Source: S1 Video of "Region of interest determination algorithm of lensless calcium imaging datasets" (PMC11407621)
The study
The authors develop an automatic method for choosing regions of interest in calcium recordings from a tiny implanted CMOS image sensor without a lens. They test it on simulated data and on freely moving mice given a hind-paw injection of formalin (painful stimulus) or PBS (control).

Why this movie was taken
It is an example of an in vivo recording from the device. The mice are transgenic Thy1-GCaMP6 (calcium indicator, brighter when calcium rises), with the sensor implanted in the dorsal raphe nucleus and lit by a blue micro-LED. Light is not focused, and illumination is uneven. The sensor has 120 x 40 pixels, about 7.5 µm each as implied by the text; recording was at about 10 frames per second. The paper notes that the sensor edges are the noisiest part, where excitation light can leak in. Single panel in false colour, apparently dark blue low to yellow high; no colour scale is given. The printed clock runs from -1:00 to 1:59; its units are not stated, and zero is probably the injection. Whether this mouse received formalin or PBS is not stated.

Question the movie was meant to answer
Does the fluorescence signal change during the recording, and if so when and where on the sensor?

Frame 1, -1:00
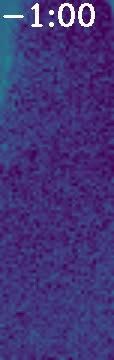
The system is a patch of neurons in the dorsal raphe nucleus of a mouse, pressed against an implanted sensor. This midbrain nucleus holds serotonin neurons intermixed with GABA and glutamate neurons. In other work, it receives pain-related input and helps adjust mood, arousal and pain transmission. When a neuron fires, voltage-gated channels admit calcium, which binds GCaMP6 and brightens it within a fraction of a second; fluorescence then decays over roughly a second as calcium is pumped out. The Thy1 promoter labels a subset of neurons and is not serotonin-specific, so the responding cell type cannot be named. Without a lens, each pixel also pools light from several somata and surrounding neurites. The experiment asks whether a hind-paw injection, probably at clock zero, recruits these neurons.

Now, before that event, the tissue gives a low, grainy signal with no distinct cell-like sources, consistent with resting calcium or with scattered firing too weak to stand out from noise. One strip along a sensor edge, near one end, is already brighter. It could be active or strongly labelled tissue, but uneven illumination or leaked excitation light is at least as likely there. A single frame cannot separate these; only change over time can suggest activity.

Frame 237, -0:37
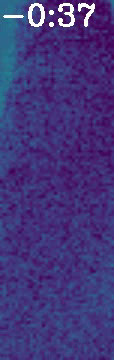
The tissue is still at baseline and gains no lasting calcium signal, but its signal pulses. From -1:00 to -0:37 it swells and fades every 1.5 to 4 seconds, about every 3 seconds on average. In each swell the edge strip broadens and the tissue beside it brightens, most strongly around -0:50 to -0:49. The middle and far end rise and fall in step, by much smaller amounts.

Swings this brief fit GCaMP6 timing, so local neurons could be firing and pausing together; in anaesthetised rats, groups of raphe neurons do follow cortical slow waves near 1 Hz (PMC3235546). But every part of the patch moves together, the swings are largest along one edge, and no cell-like source appears. That probably favours a shared physical cause: brain pulsation against the implant altering leaked light, or changing blood volume absorbing it. These frames are about 0.4 seconds apart, so a faster rhythm such as breathing could appear slowed. A constant leak alone cannot explain the swings. Any later response must exceed them.

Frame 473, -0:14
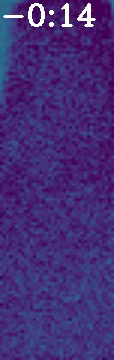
The tissue keeps pulsing at its pre-event baseline. The edge strip and the tissue beside it swell around -0:33, -0:30, -0:27 and -0:23, with weaker swells later, and fade in between, still about every 3 seconds. At -0:14 they are climbing out of another trough. Averaged over these swings, the tissue beside the strip is now dimmer than in the first 20 seconds, while the middle and far end have hardly changed on average.

A patch-wide loss of calcium would lower the far end too, so this slow sag near the edge more likely reflects a small change in contact, leaked light or blood volume there. The quick swings reach the middle and far end in phase but weakly, so a small change in lamp output could contribute, though it would not by itself make one edge swing so much more. Local neurons could still be pausing and resuming firing together, since pooled light from many neurites would look broad. The lack of any cell-sized source leaves activity possible but unsupported.

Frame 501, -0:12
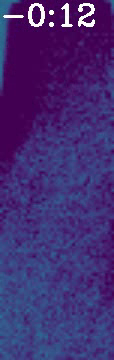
The tissue beside the edge strip abruptly loses almost all its displayed signal at -0:12, after about two seconds of its usual flicker. The loss takes about half a second or less and covers a broad wedge with a slanted boundary, while tissue toward the far end brightens modestly and the strip itself thins.

Neurons falling silent together are a poor explanation. GCaMP6 dims only as calcium is cleared and the indicator releases it, and quiet cells keep their resting fluorescence; here the grain vanishes too, so the signal has probably fallen below the display range. The opposite changes at the two ends fit better with the brain shifting or tilting against the implant, redistributing excitation and leaked light. The mouse may have moved sharply or been handled before the injection, though neither is visible. This strengthens the motion explanation for the earlier swings. The far-end brightening could include real firing, but has no cell-sized source.

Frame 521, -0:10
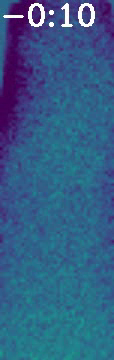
The whole recorded patch gives a huge, brief surge: tissue beside the edge first recovers, then within about 0.8 seconds nearly the entire field reaches the display ceiling at -0:11. It loses most of that within another 0.8 seconds, and at -0:10 it is still brighter than before -0:12, with a narrower dark wedge.

Near-simultaneous firing could do this, since GCaMP6 can rise and decay at about this speed, and unfocused light from many neurites would hide single cells. Handling-related arousal is a possible trigger. But stray room light is at least as likely: in earlier work with these devices, lamps needed for handling and injection passed through the thin skull and gave high readings around the injection (PMC8202083, PMC10094999). The preceding dip and the wedge's persisting slanted outline suggest that the brain also moved against the implant. If zero marks the injection, this is not an injection response.

The outermost edge strip barely brightens while everything else surges, so that part of the sensor may already be saturated by leaked light; my earlier suggestion of active tissue there looks weaker.

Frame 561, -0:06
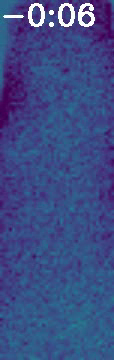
The tissue settles from the whole-field surge in two further pulses. A smaller rebound lifts the whole patch at about -0:09 and falls within half a second. Then, from -0:09 to -0:08, the tissue near the strip flares above a slanted border much like the dark wedge's, and the far end brightens along the opposite side with less gain in the middle. Within another 0.4 seconds the flare is gone and the part next to the strip has gone dark; it partly recovers by -0:06. The middle and far end do not return to their earlier level: they stay nearly twice as bright on the display as before -0:12.

A local burst of firing could raise GCaMP6 this fast, but calcium clearance should return it toward rest, not drop the band far below. A flare and a dark wedge sharing a border, with a second bright zone on the opposite side, more likely mean brain tissue rocking against the implant and redistributing excitation or stray light. The lasting rise could be arousal-driven firing or a changed light level. No cell-sized source persists, and all this precedes clock zero.

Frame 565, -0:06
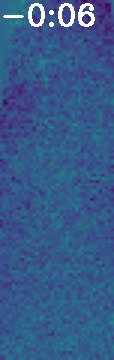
The tissue beside the edge strip regains most of its lost signal, so the drop left no lasting loss of fluorescence there. Within about 0.4 seconds the dark margin along the strip fills in to a faint, patchy dimness and the strip's border softens. The middle and the opposite side margin brighten a little too, while the far end, already above its earlier baseline, gains least.

Neurons resuming firing could raise GCaMP6 this quickly. But this signal climbs back from near the display floor, below what resting neurons gave here earlier, and stops about at baseline. That fits better with excitation or leaked light returning as the brain settles back against the implant. Blood-volume changes usually take seconds, so they are a weaker explanation for this fast recovery, though they could contribute to slower drift. No cell-sized source stands out from the grain, and clock zero has not yet arrived.

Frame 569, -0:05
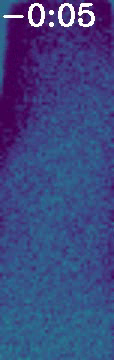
The tissue beside the edge strip loses its signal again within about a second, so the recovery at -0:06 was only a pause and my reading that the brain was settling back was premature. A band along the strip and just beyond its tip falls to the display floor with its grain gone, and the strip thins to a sharp sliver. The loss fades gradually into neighbouring tissue, while the far end holds its level.

Raphe neurons typically fire only a few spikes per second in other work, so silencing them should remove little of GCaMP6's resting fluorescence; a synchronized pause therefore explains this poorly. The same margin also darkened near -0:12 and -0:08, suggesting that one part of the tissue repeatedly shifts against the implant and changes the leaked or exciting light. Spacing of seconds is too slow for individual breaths or heartbeats, so posture changes or handling are likelier, though neither is visible. No cell-sized response appears.

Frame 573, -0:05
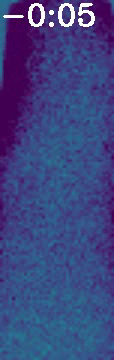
The tissue just inside the dark margin regains part of its signal within this clock second, probably in under a second, while the band along the strip stays at the display floor. The earlier gradual fade is now a steeper border. The strip shrinks slightly further, and the far end stays near its previous level.

Neurons in the recovering zone could be firing more, since GCaMP6 can brighten this fast, but the rise is modest, broad and without a cell-sized source. The steep border also argues against a boundary between silent and active neurons: without a lens, light from cells even tens of micrometres deep should blur across several pixels. A shadow or gap close to the sensor surface, shifting as the brain moves against the implant, probably fits better, although clipping at the display floor could exaggerate the edge. This supports redistributed light over a calcium response, and clock zero is still ahead.

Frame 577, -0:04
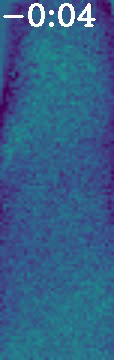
The tissue beside the edge strip recovers within about half a second and becomes brighter than the middle of the patch. Only a narrow dark line remains along the strip and just past its tip. The far end brightens by nearly as much, mostly toward the opposite side.

Neurons resuming firing would not restore signal from the display floor, so that part probably reflects the brain settling back against the implant and returning excitation or leaked light. The extra brightness could include GCaMP6 reporting a burst, perhaps from arousal. However, it repeats the layout of the flare at -0:08, with a slanted border near the strip and a second bright zone at the far end, which again favours moving tissue. Because both ends brighten together, the simple tilt I proposed at -0:12 cannot explain everything; overall contact, stray light or widespread firing may contribute.

A speck a few pixels wide in the dark margin is about cell-sized, but its dark rim suggests video compression, and one frame cannot establish a firing neuron. This still precedes zero.

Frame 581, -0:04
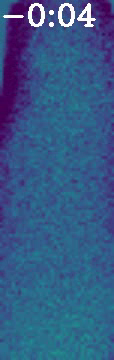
The tissue beside the edge strip loses its signal yet again, within the same clock second and so probably in under a second. The recovery I read as the brain settling back was therefore another brief swing. A broad band along the strip and past its tip returns to the display floor, and the extra brightness just inside it fades to about the level of mid-patch tissue.

That fading alone could be GCaMP6 decaying after a short burst, as calcium is pumped out. Clearance cannot explain the neighbouring band falling well below rest, so one shift of tissue against the implant, cutting excitation or leaked light, probably accounts for both. The far end stays about as bright, which argues against lamp dimming or a patch-wide fall in firing.

The cell-sized speck is lost in the dark band. A brief transient could also vanish this fast, but nothing now supports a firing neuron there. Clock zero is still ahead.

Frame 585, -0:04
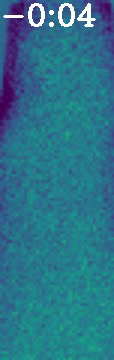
The recorded patch brightens as a whole within about 0.4 seconds. Unlike the earlier local swings, the tissue inside the dark band, the middle, the far end and the opposite margin all gain about the same amount, and the dark band gains nearly as much. The band narrows and its grain returns, but a pocket at the strip's tip stays near the display floor.

A shared burst of firing, perhaps with arousal, could raise GCaMP6 this fast over such a wide area, and out-of-focus light would hide individual cells. But neurons differ in labelling and activity, so a nearly equal gain everywhere, including the almost signal-free band, fits extra light reaching the whole sensor, from the lamp or the room, at least as well. Changing contact between brain and implant may add to it. The outermost strip hardly changes, which saturation there could explain. Isolated bright specks are no larger than the grain. Zero has still not arrived.

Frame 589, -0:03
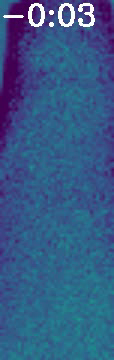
The recorded patch loses the broad rise seen at -0:04 within about 0.4 seconds, so that brightening was a transient and not the start of sustained activity. The tissue inside the band, the middle and the far end all fall by about as much as they rose, and the band along the strip returns to the display floor and loses most of its grain.

This could be GCaMP6 fading after a shared burst as neurons pump calcium out; its half-decay in cortical neurons of Thy1-GCaMP6 mice is about 0.1 to 0.7 seconds (PMC4177405). But an equal rise and equal fall across the patch, each within one brief step, also fits a flicker of outside or lamp light. No cell-sized source appears.

The outermost strip stays smooth and mid-scale, as it did through the -0:11 surge. That fits a saturated sensor edge if the display shows change from a baseline, as in earlier analyses from this device (PMC10094999); its brightness should then not be read as raw fluorescence. Clock zero is still ahead.

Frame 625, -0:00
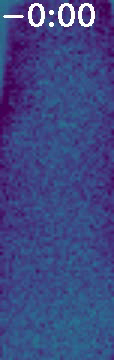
Just before clock zero the patch goes through one more broad rise and fall, with no sustained calcium response. The band beside the edge strip first widens at the display floor while the middle dims. By -0:01 the band has narrowed, and the middle and far end brighten for about a second. By -0:00 both have dropped below their -0:03 level, in under a second.

Neurons firing together and then quieting could produce that broad rise and fall as GCaMP6 follows calcium influx and clearance. During the final drop, however, the band regains some signal and grain while the rest dims. A uniform fall in lamp light, outside light or firing cannot explain these opposite changes; brain movement redistributing excitation or leaked light could, perhaps with activity mixed in.

No cell-sized source appears, and this unstable baseline makes any immediate response after zero hard to identify.

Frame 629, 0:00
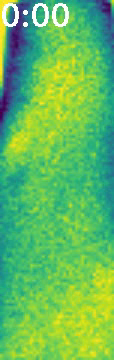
The whole recorded patch steps up as the clock passes zero, making this the first candidate for an injection-linked response. The middle, the far end and the tissue inside the dark band all jump within about 0.4 seconds. Needle pain or handling could recruit raphe neurons; after a footshock, for example, calcium in raphe GABA neurons peaked at about 1 second and decayed within about 3, while serotonin neurons did not rise (PMC4738365). PBS involves the same prick, so this need not mean formalin pain.

A purely neuronal reading is doubtful, though. The outermost edge strip, nearly constant until now even through the -0:11 surge, jumps to the ceiling in the same step, and a changed pattern of dark margins and slanted borders appears with it. Calcium is unlikely to do that. Probably light leakage or contact changed during the injection, or the clock joins two separate stretches of recording: in earlier work with this device, the handling period with outside light was cut out (PMC10094999). Whether that was done here is not stated. No cell-sized source stands out; persistence beyond a few seconds would make a brief movement alone less likely.

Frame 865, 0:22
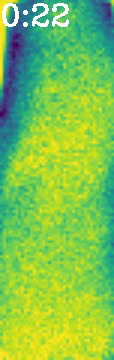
The patch stays above its pre-event level, apart from the dark band, for about 22 seconds after zero, unlike the surge at -0:11, which collapsed within about a second. The rise is not a plateau. The middle sinks by 0:08; the zone inside the dark band flares briefly at 0:08 and again at 0:11 to 0:12, with the slanted outline seen at -0:08. Then the middle and far end climb to a higher peak from 0:14 to 0:18 and ease by 0:22.

GCaMP6 would need continuing calcium entry to stay bright this long, so repeated firing is possible. With this device, other formalin-injected mice showed raphe fluorescence rising immediately after injection, and PBS-injected mice did not (PMC10094999). But which injection this mouse received is unknown.

The edge strip has also stayed at the ceiling since zero, so a lasting shift in contact, leaked light or display baseline would look the same. Flares reusing a pre-zero outline point to brain movement more than to injection-driven bursts. At 0:15 the dark band lies at the floor while the rest peaks, so light is still being redistributed. No cell-sized source emerges; neuronal activation remains unproven.

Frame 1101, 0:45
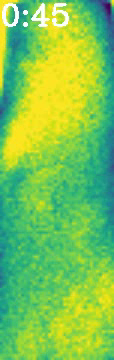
The patch holds its post-zero elevation with only slow wavering until about 0:43, apart from a brief flare, and then splits. It swells to a broad peak near 0:27 and eases by 0:30. At 0:32 the band and the zone inside it flare for under a second without the middle or far end following. At 0:44 to 0:45 a stronger flare takes that zone to the display ceiling within about a second, while the middle and most of the far end dim. Signal this persistent could report GCaMP6 kept bright by repeated firing, with continued nociceptive input or arousal as possible drivers.

The split itself could be local neurons bursting as others quiet. However, the bright zone ends abruptly at a slanted border, like the flares at -0:08 and 0:11, whereas unfocused fluorescence should fade gradually. The neighbouring dark band brightens together with it, so brain tissue moving against the implant and redistributing light probably explains most of it.

The edge strip remains at the ceiling, so a lasting contact, leakage or baseline change still competes with sustained firing. The bright zone is far larger than a neuron, and no cell-sized source persists.

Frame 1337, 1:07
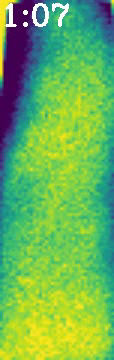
The patch flickers rapidly while staying mostly above its pre-zero level for more than a minute. After 0:45 the zone inside the dark band flares again near 0:47, 0:50 and 0:51, collapses by 0:52, flares weakly at 0:54, then strongly at 0:57 and 1:02. Each bright episode lasts about a second or less and reuses nearly the same slanted outline. From 1:04 the band stays at the display floor, and the middle and far end brighten as it darkens. The split at 0:45 was therefore one of many swings, not a new stage of the response.

One local group of neurons bursting repeatedly could relight the same zone at this pace, since GCaMP6 can rise and fade within a second. But the outline is the one seen at -0:08, before any injection, and each collapse carries the neighbouring band down to or near the display floor. Brain tissue moving between similar positions against the implant, perhaps with posture or limb movement, probably fits better.

The lasting elevation could still include sustained, injection-driven firing. However, the edge strip, though thinner at times, also remains at the ceiling, so lasting leakage is not excluded. No cell-sized source persists.

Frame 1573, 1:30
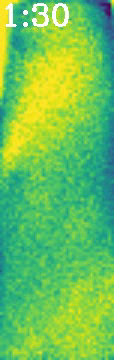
The patch gives up part of its elevation in the middle and far end, then flares again inside the dark band. The dimming takes about a second, near 1:13, and begins while the band is still wide and at the floor. A brief flare follows at 1:14 to 1:15, and the band returns to the floor until 1:17. It narrows up to 1:20; then the whole patch dips together at 1:21. From 1:23 the band slowly regains signal and holds steady until, at 1:30, the inner zone jumps to the ceiling with its familiar slanted border.

The dimming could be GCaMP6 losing calcium as firing wanes, since it begins before the band recovers and is too quick for ordinary bleaching. The flares could be local bursts, but their repeated outline and the band's rise with them still favour brain movement against the implant. The band's gradual narrowing shows that contact or leakage probably varies continuously, as well as in jumps.

The edge strip stays at the ceiling, so lasting leakage still competes with sustained firing. No cell-sized source persists.

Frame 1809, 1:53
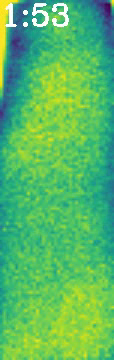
The patch swings again, then settles into a moderate elevation still above most of its pre-zero level. The inner flare fades by 1:32 as the band beside the edge strip darkens, and a second flare with the same outline rises and falls around 1:35. By 1:38 the band is broad and at the floor while the middle and far end have brightened; by 1:41 those regions dim, yet the band stays wide. From 1:45 the band narrows and regains grain, and the rest varies little for about eight seconds.

The dimming at 1:41 could be GCaMP6 losing calcium after a shared burst. The band did not recover with it, so the band and the wider patch are not rigidly coupled, and activity or a second optical effect may act on the wider patch. The opposite side margin also darkens at 1:41 to 1:42, however, which probably means altered contact or light delivery.

Nearly two minutes of elevation could reflect sustained firing, but the edge strip's persistent ceiling signal keeps lasting leakage possible, and no cell-sized source persists.

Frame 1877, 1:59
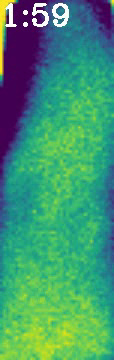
The patch surges and then drops, so the settling I described at 1:53 was only a pause. The middle and far end brighten at 1:54 and ease at 1:55. At 1:56 the zone inside the dark band flares to the ceiling, along with part of the far end. Within about a second the whole patch dims, and the band spreads to a broad, grainless wedge that persists through 1:59.

The flare could be GCaMP6 reporting a shared burst, with the middle's dimming as calcium clearance. Clearance cannot push the wedge far below rest, however, and its sudden spread followed by a hold looks more like brain tissue shifting to a new position against the implant. The opposite margin darkens too, which supports altered contact or light delivery.

The recording thus ends with the middle and far end still above most of their pre-zero level. Sustained firing after the probable injection remains possible, but the edge strip, shorter yet still at the ceiling, keeps lasting leakage possible, and no cell-sized source persists.

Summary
The recording follows a patch of dorsal raphe tissue, a midbrain region that receives pain- and arousal-related input in other work. Firing admits calcium and brightens GCaMP6; clearance dims it. Without a lens, each pixel pools many somata and neurites.

Until -0:12 the tissue was dim and pulsed about every 3 seconds, most strongly beside one edge. At -0:11 nearly the whole patch surged to the display ceiling for about a second. It then flickered, and the middle and far end stayed brighter than before. At 0:00 everything outside the dark band stepped up within about 0.4 seconds and then stayed mostly elevated, highest from 0:14 to 0:18, with partial loss after 1:13. Second-long flares with one repeated slanted outline recurred at -0:08, 0:08, 0:11 and many times from 0:44 on. At 1:57 a dark wedge spread beside the edge strip, yet the middle and far end were still elevated at 1:59.

Lasting brightness could mean repeated firing. The repeated flares, dark wedges and the edge strip's jump probably reflect movement against the implant and altered light, so both may contribute.

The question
Partly answered. The signal clearly changes: it pulses before zero, surges at -0:11, steps up at 0:00 and stays mostly elevated until 1:59. The main lasting increase is in the middle, the far end and the zone inside the dark band; compare -0:04 with 0:22. The band beside the edge strip repeatedly falls to the display floor.

The movie does not show how much of this is calcium. The step at zero is completed within one 0.4-second interval and includes the edge strip, which had been almost constant even through the surge. A change of leaked light or contact, or a cut in the recording around the injection, could produce it; in earlier work with this device the injection period was cut out because of outside light (PMC10094999). With one animal and an unstated treatment, the change cannot be linked to pain, or even firmly to injection.

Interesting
First, the tissue brightened before zero, in the -0:11 surge and as a lasting rise by -0:07. Raphe neurons may respond to handling, but lamps or an opened enclosure could also light the sensor. My confidence in a neuronal cause is low. A light meter beside the mouse, synchronized video and sham handling in darkness would test this.

Second, the elevation outlasted any single GCaMP6 transient by nearly two minutes. In other mice with this device, raphe fluorescence rose after formalin but not PBS (PMC10094999), so sustained firing is plausible; altered blood volume, contact or baseline would look similar. I am sure it persisted but not of its cause. Calcium-independent reference fluorescence, mice expressing GFP instead of GCaMP6, an uncut recording, and formalin versus PBS would separate these. Cell-type-restricted GCaMP could then identify the neurons.

Third, most flares after zero closely reproduce the layout of the one at -0:08: a bright zone above a slanted border near the strip, with a second bright zone on the opposite side of the far end. That makes them unlikely to be specific to the injection. Moving tissue, a vessel or a fluid-filled gap near the sensor could create the border. I am fairly confident that a physical boundary contributes, but not which one. Head acceleration recordings, vascular labelling and post-mortem histology of the implant track could identify it.

